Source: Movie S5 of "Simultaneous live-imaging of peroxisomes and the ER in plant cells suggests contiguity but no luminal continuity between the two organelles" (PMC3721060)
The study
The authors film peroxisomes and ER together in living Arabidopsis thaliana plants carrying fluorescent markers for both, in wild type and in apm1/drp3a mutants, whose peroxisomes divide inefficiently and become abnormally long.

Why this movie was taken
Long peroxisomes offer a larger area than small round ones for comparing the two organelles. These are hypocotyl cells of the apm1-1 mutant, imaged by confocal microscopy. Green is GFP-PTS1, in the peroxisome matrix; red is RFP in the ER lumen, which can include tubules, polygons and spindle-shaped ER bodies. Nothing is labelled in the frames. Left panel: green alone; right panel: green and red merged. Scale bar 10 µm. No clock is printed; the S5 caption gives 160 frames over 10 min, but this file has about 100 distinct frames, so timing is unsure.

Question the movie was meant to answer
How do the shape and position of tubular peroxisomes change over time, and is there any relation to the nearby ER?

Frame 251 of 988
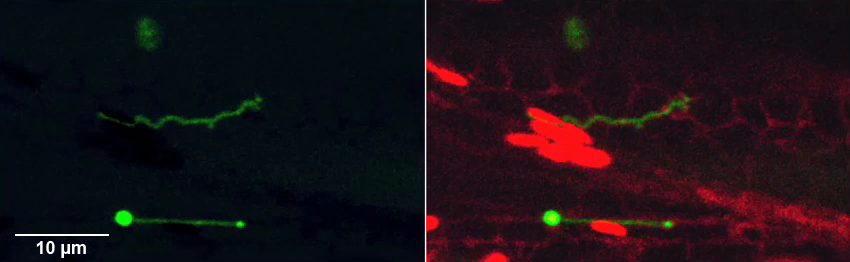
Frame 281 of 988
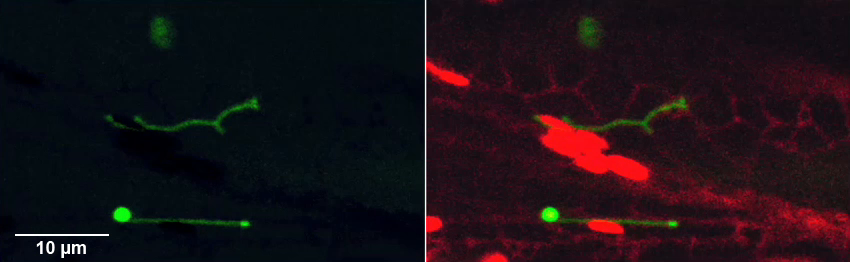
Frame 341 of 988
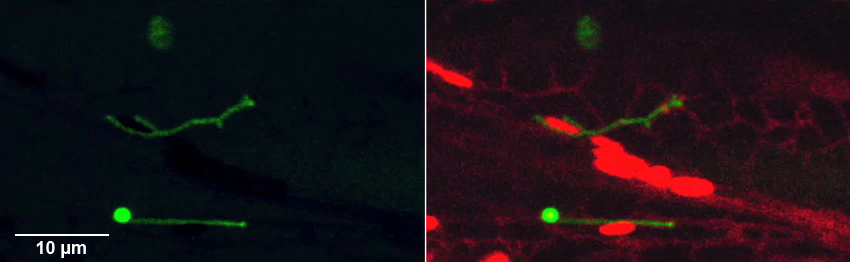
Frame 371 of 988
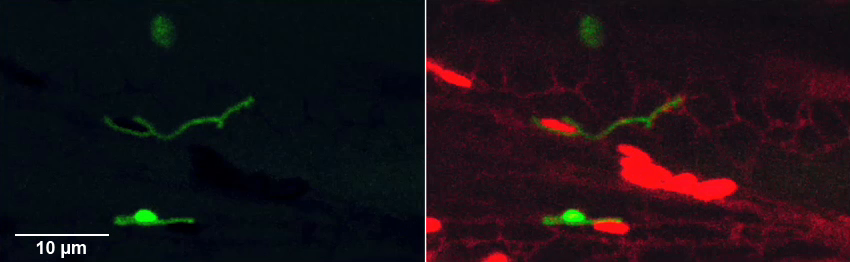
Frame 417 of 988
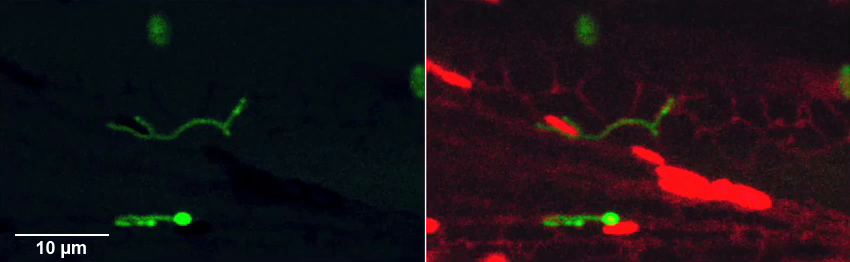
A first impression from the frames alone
A branch appears to be drawn out of the tubule at a pinned point: its tip stays put while the junction moves away. The frames suggest a mechanism the notes do not state. Read by eye from the sheets, the tubule already runs through this spot at 191-221, a bend stands there at 251, and a stub or branch tip sits there from 281 to the end, within well under 1 µm. Meanwhile the rest of the tubule sags and is carried toward the streaming lane. The branch therefore seems to lengthen by its base leaving a held tip, not by its tip growing outward. Inference: a point attachment on the side of the membrane was loaded laterally and pulled out a tether that became a lasting limb. This would let static tethers turn an undivided peroxisome into a branched one without an active protrusion.

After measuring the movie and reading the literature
Peroxisome branch lengthens while its tip stays put
In one plant cell, one arm of a long peroxisome grew nearly threefold while its tip stayed fixed and its fork moved away, mostly as a neighbouring ER body moved; what held the tip, and how the arm first arose, are not shown.

Two things the claim needs could not be tested: a physical attachment at the tip, and whether the limb was hidden under ER bodies before it appeared. The movie has only a peroxisome matrix marker and luminal ER.

What is seen is firm but single: one limb, one peroxisome, one cell. From 311 to 987 its tip varies by about 0.1 µm SD, while its fork moves 3.9 µm and the limb grows from 2.3 to 6.8 µm. The other limb of the same peroxisome does the opposite: its tip advances about 3 µm while its fork barely moves. Two branches in Movie 3 also grow at their tips. So one of four branch events lengthened at its base, and none of the three other movies opened repeats it. This is not evidence for a general way of branching.

The lengthening is concentrated at 417-461, when the cradled ER body moves with the fork at its leading end (r = 0.99 over nine images, in effect one movement). At 401-417 the other arm of the cradle leaves its resting place and is then swept along. I infer that the fork was carried with the ER body and that the loose arm gave up length to the held limb. Some measurements do not fit a simple load. The large ER-body cluster streamed past at 311-417 without moving the fork; the fork eased back about 1 µm after 461; and it crept on again long after the ER body had left. Total skeleton shows no net gain, but it is too rough to prove conservation.

The origin is less certain. A crest stands at this spot at 237-251 and an open limb by 267, but the tubule is then wavy and its left end is advancing, so slack may have made the kink. Dimming over ER bodies means a hidden limb cannot be excluded. The tubule's presence there at 191-221 is weak evidence, since it lay along that line from about 71.

No ER tubule is resolved at the fixed tip, so an ER tether there is not supported. The authors explain such shapes by adhesion to ER bodies and polygons. Their Figure 4C shows the later stages without pointing out the tip. The nearest opened precedent is actin-anchored, kinked plastid stromules. I rate this a real, unreported detail and a new case of a known kind, with the mechanism untested.

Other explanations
1. Limb pre-existed under or beside the ER bodies and was uncovered at 251-267 (~40%). For: green is dim where the strand crosses ER bodies and recovers as they leave. Against: the spot is at the cluster's edge and only one ridge is visible at 207-237. Concerns origin only; not excluded.
2. Two peroxisomes touching, an apparent branch (~10%, overlaps 1). For: matrix continuity was untested, and Figure 3D shows tubules overlapping without exchange. Against: the parts stay joined to the end.
3. Active outgrowth of this tip after 311 (<5%). Against: still tip. It is what the other three branch events show.
4. ER body carries or pushes the fork and the limb merely trails, held by drag rather than a discrete pin (~20%). For: co-movement at 327-461. Against: the tip does not trail; it stays within ~0.1 µm SD for the rest of the movie.
5. Slack buckling at 237-251 made the first kink (~40%, can combine with the pin). For: left end advances and the tubule turns wavy. It argues against a taut sideways pull as the start.
6. Drift, splice or tracking artefact (<3%). Against: other parts move freely while ER polygons stay put.

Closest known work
Nearest opened: PMC5815851 (passages), plastid stromules. Same: actin gives static anchor points, and a stromule retracts to a kink held at actin and stays for minutes. Differs: plastid; retraction to an anchor, not a fork moving away from a held tip. Left as new: one peroxisome limb measured lengthening at its base.
PMC3721060 (opened): same movie, adhesion and moulding by ER; does not separate tip from fork.
PMC10726010 (opened, passages): ER pulls stromules at contact sites, not always at the tip. Differs: there the contact moves with ER; here the tip is still and no ER is resolved at it.
PMC10215794 (opened, passages): motor-driven peroxisome protrusions need an immobilised peroxisome. Differs: body held, extension pulled.
PMC4809892 (opened, passages): tweezer evidence for peroxisome-chloroplast tethering in plants.
PMC7659723 (not opened; abstract): yeast peroxisome-plasma membrane tether.
PMC3091094 (stromule branching with ER): tried, not in the open collection, so the closest plastid precedent is unchecked.

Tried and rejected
Phase correlation of red for drift: unreliable. Automatic fork tracking before 311: wrong branch picked, not used. Hairpin test: no general doubling, but 2 of 9 pairs had a brighter limb and one main profile was misplaced. ER junction at the tip: none resolved. Repeat in Movie 3: tips move outward. Strict conservation of total length: not established. Left-arm length was not measured as an arc, so transfer from it is inferred from its end points. Searches for pulled-tube branching found no direct match. All 40 calls are used, so no further test could be run for this revision.

